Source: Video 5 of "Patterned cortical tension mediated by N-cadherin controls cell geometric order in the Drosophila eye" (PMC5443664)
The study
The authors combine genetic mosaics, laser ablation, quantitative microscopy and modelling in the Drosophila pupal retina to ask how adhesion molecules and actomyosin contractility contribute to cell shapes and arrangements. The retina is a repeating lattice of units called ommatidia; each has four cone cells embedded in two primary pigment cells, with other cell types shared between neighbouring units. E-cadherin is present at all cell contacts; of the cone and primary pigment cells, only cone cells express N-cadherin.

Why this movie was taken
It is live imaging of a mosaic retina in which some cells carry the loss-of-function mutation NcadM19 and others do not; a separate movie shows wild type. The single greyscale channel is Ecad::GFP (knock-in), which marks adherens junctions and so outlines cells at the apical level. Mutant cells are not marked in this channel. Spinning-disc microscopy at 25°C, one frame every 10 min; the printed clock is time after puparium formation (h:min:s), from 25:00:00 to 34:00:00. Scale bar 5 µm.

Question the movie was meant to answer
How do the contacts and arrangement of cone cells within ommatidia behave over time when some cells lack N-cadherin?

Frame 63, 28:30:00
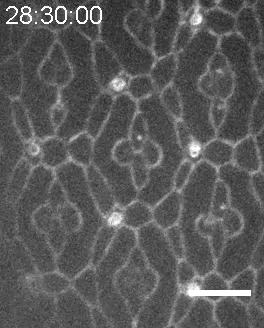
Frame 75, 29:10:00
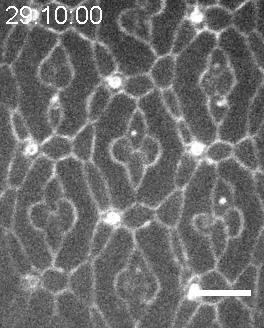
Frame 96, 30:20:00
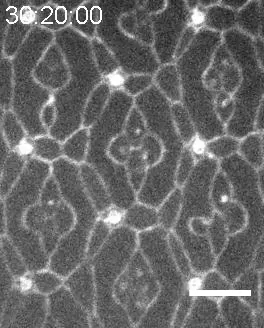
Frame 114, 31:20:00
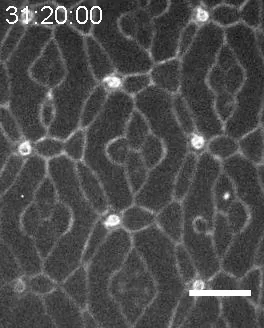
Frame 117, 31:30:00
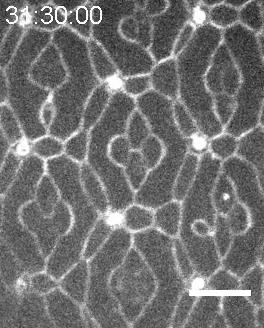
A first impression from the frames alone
The cone–cone interface shows no clear Ecad::GFP line just before the knob closes off. At 29:50–30:20 the pigment-facing outline of the knob is crisp and runs straight into the equatorial cell's outline. Almost no Ecad::GFP line crosses the neck between the two cells. By 30:40 the neck has closed to a ring with signal all round. One reading is that this cone–cone contact lost E-cadherin selectively before it collapsed, so the failing contact lost both cadherins rather than only N-cadherin. The contact could also tilt or lie below the focal plane, or the knob could be a lobe still continuous with the equatorial cell. The notes treat the neck as an adhesion–tension matter and do not ask why its junction is unseen.

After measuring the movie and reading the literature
Faint cone-cell border is dim, not uniquely lost
In a fly eye with patches of cells lacking N-cadherin, the E-cadherin line between one bulging cone cell and its neighbour is very faint for 40 to 50 minutes, but borders of the same kind in the neighbouring unit are usually fainter and do not collapse, so the faintness is no sign that this border failed.

The deciding test, looking through the z-stack for a border in another plane, cannot be run. And the neck is truly very dim: it lies below the mutant/mutant contacts of the centre ommatidium in 10 of 10 comparisons, and in 2 of 5 images it cannot be told from background. The first reader saw something real.

The paper's Figure 6B, made from this movie, says what the cells are. Top, right and bottom cone cells of this ommatidium are marked mutant; the left one, the knob, is not (position matched). The neck is therefore a contact between an N-cadherin-positive cell and a mutant cell.

Contacts of this class are the proper comparison. The lower-left ommatidium has two, because its bottom cell is its only unmarked one. Between 29:40 and 30:20 they are dimmer than the neck in 9 of 10 comparisons and undetectable in 6 of 10, and neither collapses. In Video 2, 2 of 2 such contacts are dim before ablation, at 34-35 and 20 grey levels, against 75-78 for the mutant/mutant contact (an earlier value in a check ran into the ablation and is withdrawn). The paper measured the same order in fixed tissue: 1654 for positive/mutant, 2467 for mutant pairs, 2294 for cone/pigment. A missing line is thus usual for this class in live video and does not mark a failing contact.

The time course gives the loss reading partial support. The neck drops to 0.35 of the knob's outline at 29:50, recovers to 0.56, drops to 0.34, recovers to 0.63, then brightens to 0.94-1.33 as the knob closes. A contact that gave way by losing E-cadherin should be dimmest when it closes; this one is brightest. But its dip and rise are not copied by all matched contacts, and merging of the vertices by blur explains only part of the rise. Focus, with 1 um z-steps, is a plausible cause of the flicker and is untested. Lone positive cells carry a Myosin-II ring in other ommatidia; whether that closes this knob is also untested.

Nearest print is the source paper itself, which reports low E-cadherin at cone-cone contacts and quantifies this class. Wild-type live intercalation and shear-driven E-cadherin loss in the embryo are the next nearest. What is left is one unreplicated neck that is dim and then bright. Verdict: the dimness is real, sometimes below detection, and already explained by contact class; selective E-cadherin loss before collapse is not supported, at about 0.12.

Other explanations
1. Selective, transient E-cadherin loss at the contact before collapse (about 0.12). For: undetected in 2 of 5 images, 0.34-0.37 at f87 and f93, brighter before and after. Against: higher again at f90 and f96; brightest, not dimmest, at closure (f99-f108); matched contacts dimmer in 9 of 10 without collapse. n = 1 contact. The deciding test, the z-stack, cannot be run.
2. Tilt or focus alone, with normal high E-cadherin (about 0.07). For: coarse z-steps, flicker, lower-left contacts also lowest at f93 (8 and 6). Against: such contacts are dim in fixed summed stacks too, and the centre ommatidium's contacts do not dip at f93 (42 and 61). It may add to the flicker.
3. The knob is a lobe of the lower cell (about 0.03). Against: Fig 6B scores it as a separate cell; a line is present at f84, f96 and from f99.
4. Late brightening is only merging vertices: the model gives up to 0.67 for a 0.4 line 7 px long, or 0.93 for a 0.7 line, against 1.08 measured at 7 px and 1.2-1.3 at 11-12 px. Insufficient alone.
5. Duplicated frames, bleaching, display scaling: triplication handled; brightness steady at 109-121 across f88-f103.

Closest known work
PMC5443664 (source, opened) is nearest: same reporter and mutation; it quantifies E-cadherin at positive/mutant contacts (n = 26, lower than mutant pairs and cone/pigment) and Myosin-II around a lone positive cone cell (n = 41). Left as new: only the unreplicated time course of one neck, dim and then bright at closure. PMC8180261 (opened by passages): live Ecad::GFP of wild-type cone-cell intercalation and contact-by-contact E-cadherin levels; not this mosaic. PMC6258672 (opened by passages): shear lowers E-cadherin on shrinking embryonic junctions, a precedent for rival 1; here the contact is brighter, not dimmer, when shortest. Hayashi and Carthew 2004, cited in the source, not opened.

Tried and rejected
Rejected: 'no line at all' (3 of 5 images above null); 'the neck is uniquely empty' (matched contacts dimmer in 9 of 10); also my own first claim that all other cone-cone contacts are as dim (mutant/mutant centre contacts brighter in 10 of 10). Replaced: the Video 2 value of 15.7 in a check, contaminated by ablation. Blur alone does not explain late brightening. Videos 1 and 4 unsuitable. Could not run: z-stack, membrane marker, clone marker. Limits: endpoints by eye, 8-bit compressed video, one knob. Five searches found no report of E-cadherin loss at a cone-cell contact before collapse.

